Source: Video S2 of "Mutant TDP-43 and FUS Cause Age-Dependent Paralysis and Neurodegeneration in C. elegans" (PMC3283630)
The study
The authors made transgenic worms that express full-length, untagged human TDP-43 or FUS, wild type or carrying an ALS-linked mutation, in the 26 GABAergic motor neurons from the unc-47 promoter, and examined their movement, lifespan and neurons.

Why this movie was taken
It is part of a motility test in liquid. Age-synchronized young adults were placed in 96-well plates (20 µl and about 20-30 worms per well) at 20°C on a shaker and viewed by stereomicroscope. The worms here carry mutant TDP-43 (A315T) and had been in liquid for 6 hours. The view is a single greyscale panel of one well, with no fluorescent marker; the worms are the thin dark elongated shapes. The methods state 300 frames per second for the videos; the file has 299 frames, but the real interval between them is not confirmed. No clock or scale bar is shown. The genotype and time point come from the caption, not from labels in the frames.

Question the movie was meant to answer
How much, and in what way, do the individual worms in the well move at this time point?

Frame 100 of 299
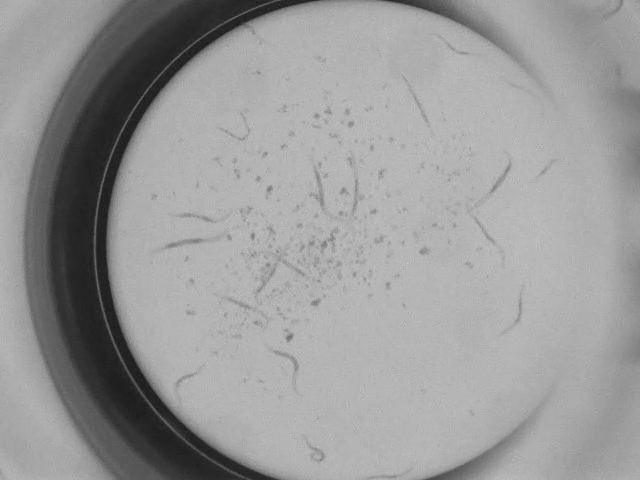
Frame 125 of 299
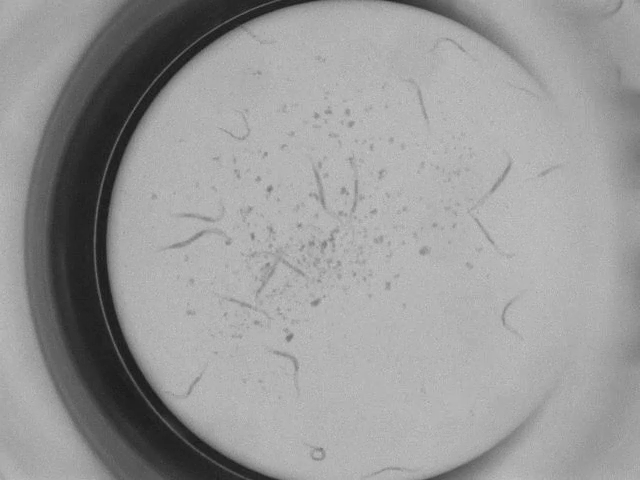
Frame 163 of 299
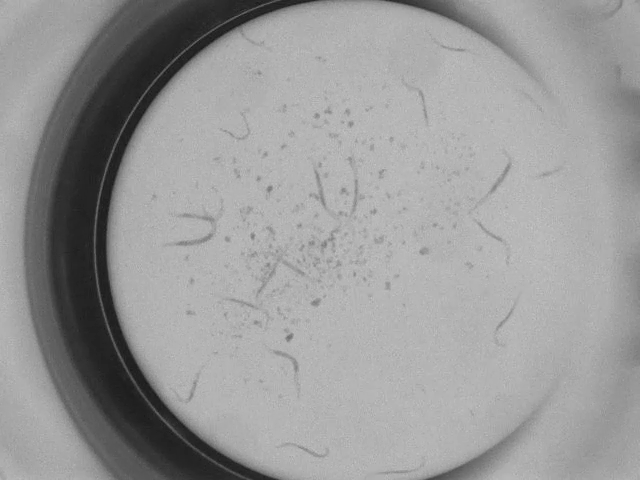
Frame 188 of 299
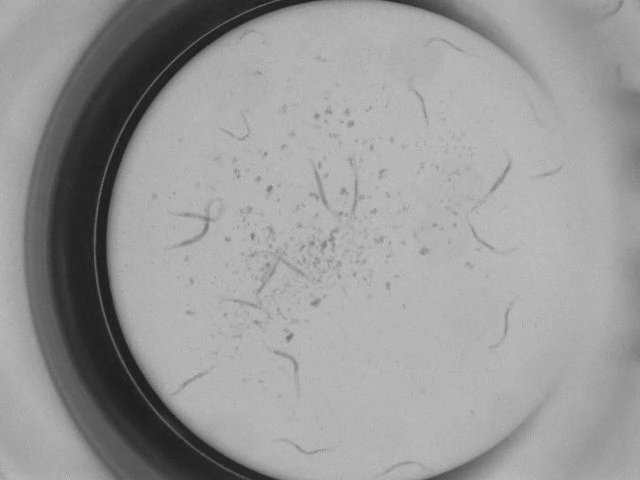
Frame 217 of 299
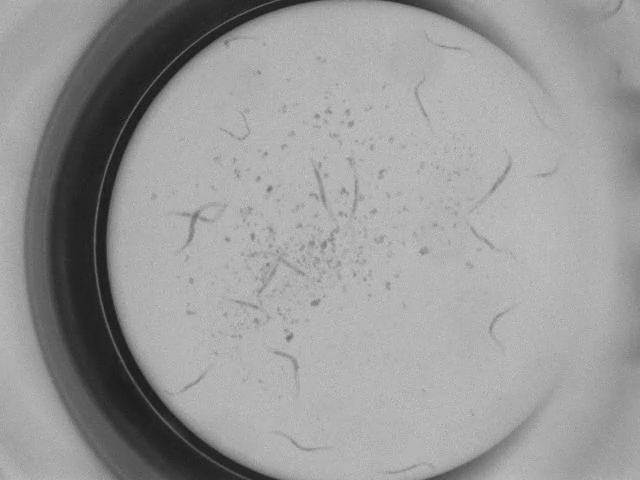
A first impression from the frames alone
Tempo roughly doubles as the worm comes to contact and overlap its neighbour. Frames and notes: cycles of about 40-50 frames with holds (to about 107) give way to about 31, 25 and then 20-22 frames. Over the same period the inner end sweeps repeatedly against the neighbour and crosses it from about frame 171. Inference: repeated touch could raise arousal or supply mechanical feedback that shortens dwell. Equally, a spontaneous change of state could cause the overlap as strokes grow larger. The acceleration shows that the early slow rhythm was not this animal's fixed limit.

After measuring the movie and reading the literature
A sluggish worm speeds up; touch not shown
One slow-swimming TDP-43 mutant worm more than doubled its beat rate within a single short clip; it overlapped its neighbour both before and during the change, so whether touch or a spontaneous change of state caused it cannot be settled from this movie.

The tests that would show a cause come first. Touching, separating, or using touch-insensitive worms cannot be done on a recording. The refuter that could be checked, speeding up before any contact, did not come out: overlap precedes the rise. What follows is therefore one animal's tempo change with cause unsettled.

One worm of the eight timed in this A315T clip more than doubled its beat. Its cycles last 53, 39, 31, 25, 21 and 21 frames, measured on the body away from its neighbour; the kymograph shows the same smooth rise. Troughs give a somewhat smaller change, 44 to about 21. A worm on the right keeps 43-50 frames throughout, so the camera clock is not responsible. The observation is confirmed.

Was contact the driver? The inner end already meets the neighbour at about frames 15-43 and 64-78, when the worm is slow. Measured overlap per cycle is 0.47, 0.03, 0.29, 0.72, 1.0, 1.0, with early values depending on the threshold. No step follows an overlap, and the period is already near 25 frames when lasting overlap begins at 159. The outer tip moves forward about 35 pixels, so swimming ahead can by itself produce the crossing. Yet from the second cycle on, overlap and tempo rise together, and touch can raise worm speed for up to two minutes. A delayed effect fits too.

Other worms do not decide it. Of two rim worms viewed closely and seen apart from neighbours, one sped up (36, 27, 24 frames), but while uncoiling from contact with itself, and then slipped back to 30; the other slowed from 31 to 45. Of four worms in overlapping or adjoining pairs, two sped up: this one, and one of a crossed pair in the mutant FUS clip, which had no contact onset to explain it. No contact-free worm doubled its tempo. I put a spontaneous change at 55% and touch at 25%. A flat view cannot tell touch from overlap in depth.

What stands is narrow: this worm's slow rhythm was not its limit. It approaches but does not reach the N2 cycle of about 15 frames. The nearest known result is that worms lacking GABA transmission swim slowly and that ending light-driven silencing doubles the rate; singly housed worms also switch swimming states on their own. N2 tempo drifts here as well. The source paper's liquid figure and text report percent paralysed, not tempo or contact, and its supplement is lifespan. I score this as a new case of a known kind.

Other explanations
1. Touch raises arousal, perhaps with delay. About 25%. For: overlap comes first and recurs; mechanical stimuli raise crawling speed for up to 120 s (PMC6162336); a crossed mFUS worm also sped up. Against: no step after contact; that mFUS pair has no contact onset and its partner showed no clear rise; the right-middle worm, whose tip adjoins a neighbour, shows no steady rise. Real touch cannot be told from overlap at different depth.
2. Mechanical: the hold at about 30-57 was the body pressing on its neighbour. About 10%. For: the longest cycle has that overlap. Against: the most overlapped cycles are the fastest.
3. Hydrodynamic coupling. About 4%. The neighbour's outer half is nearly still; its inner half does move and was not timed.
4. Frame-rate or splice artefact. Under 2%.
Unassigned: about 4%.

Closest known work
Nearest: PMC7986531 (opened). GABA-transmission mutants swim at lower frequency, and frequency doubles from 0.5 to 1 Hz when silencing of GABA neurons by light ends. Same: slow swimming with weak GABA, reversible about twofold. Differs: experimenter-driven; no TDP-43.
PMC7478975 (opened in passages): singly housed worms switch suddenly between active and inactive swimming. Same: change of state without company. Differs: not a graded tempo rise.
PMC2834598 (opened in passages): swimming and quiescence alternate.
PMC6162336 (opened in passages): mechanical stimuli raise crawling speed; not worm contact, not swimming.
PMC3407135: search result only, not opened.
Left as new: one A315T worm showing a graded rise over six cycles without an applied stimulus. Searches on worm-to-worm contact and swimming tempo returned no match; this is a limited search.

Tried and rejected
- First contact detector missed overlaps visible by eye; replaced in a check, which is itself threshold-dependent.
- Principal-component traces drifted; not used for numbers.
- mFUS worm near (461,88), periods 30,30,33,32,20,40,21,18,23: shortening not matched by the principal-component trace; not counted.
- Lower-left and top-left A315T worms: irregular, counted as no clear trend.
- N2 worms in Video S10 also change tempo, including slowing (14,13,14,14,16,16,17,18,18,19); tempo drift is therefore not special to A315T.
- My earlier wording that contact is 'not favoured' by the isolated worms was too strong: the counts are 1 of 2 closely checked worms against 2 of 4 in pairs, too few to separate.

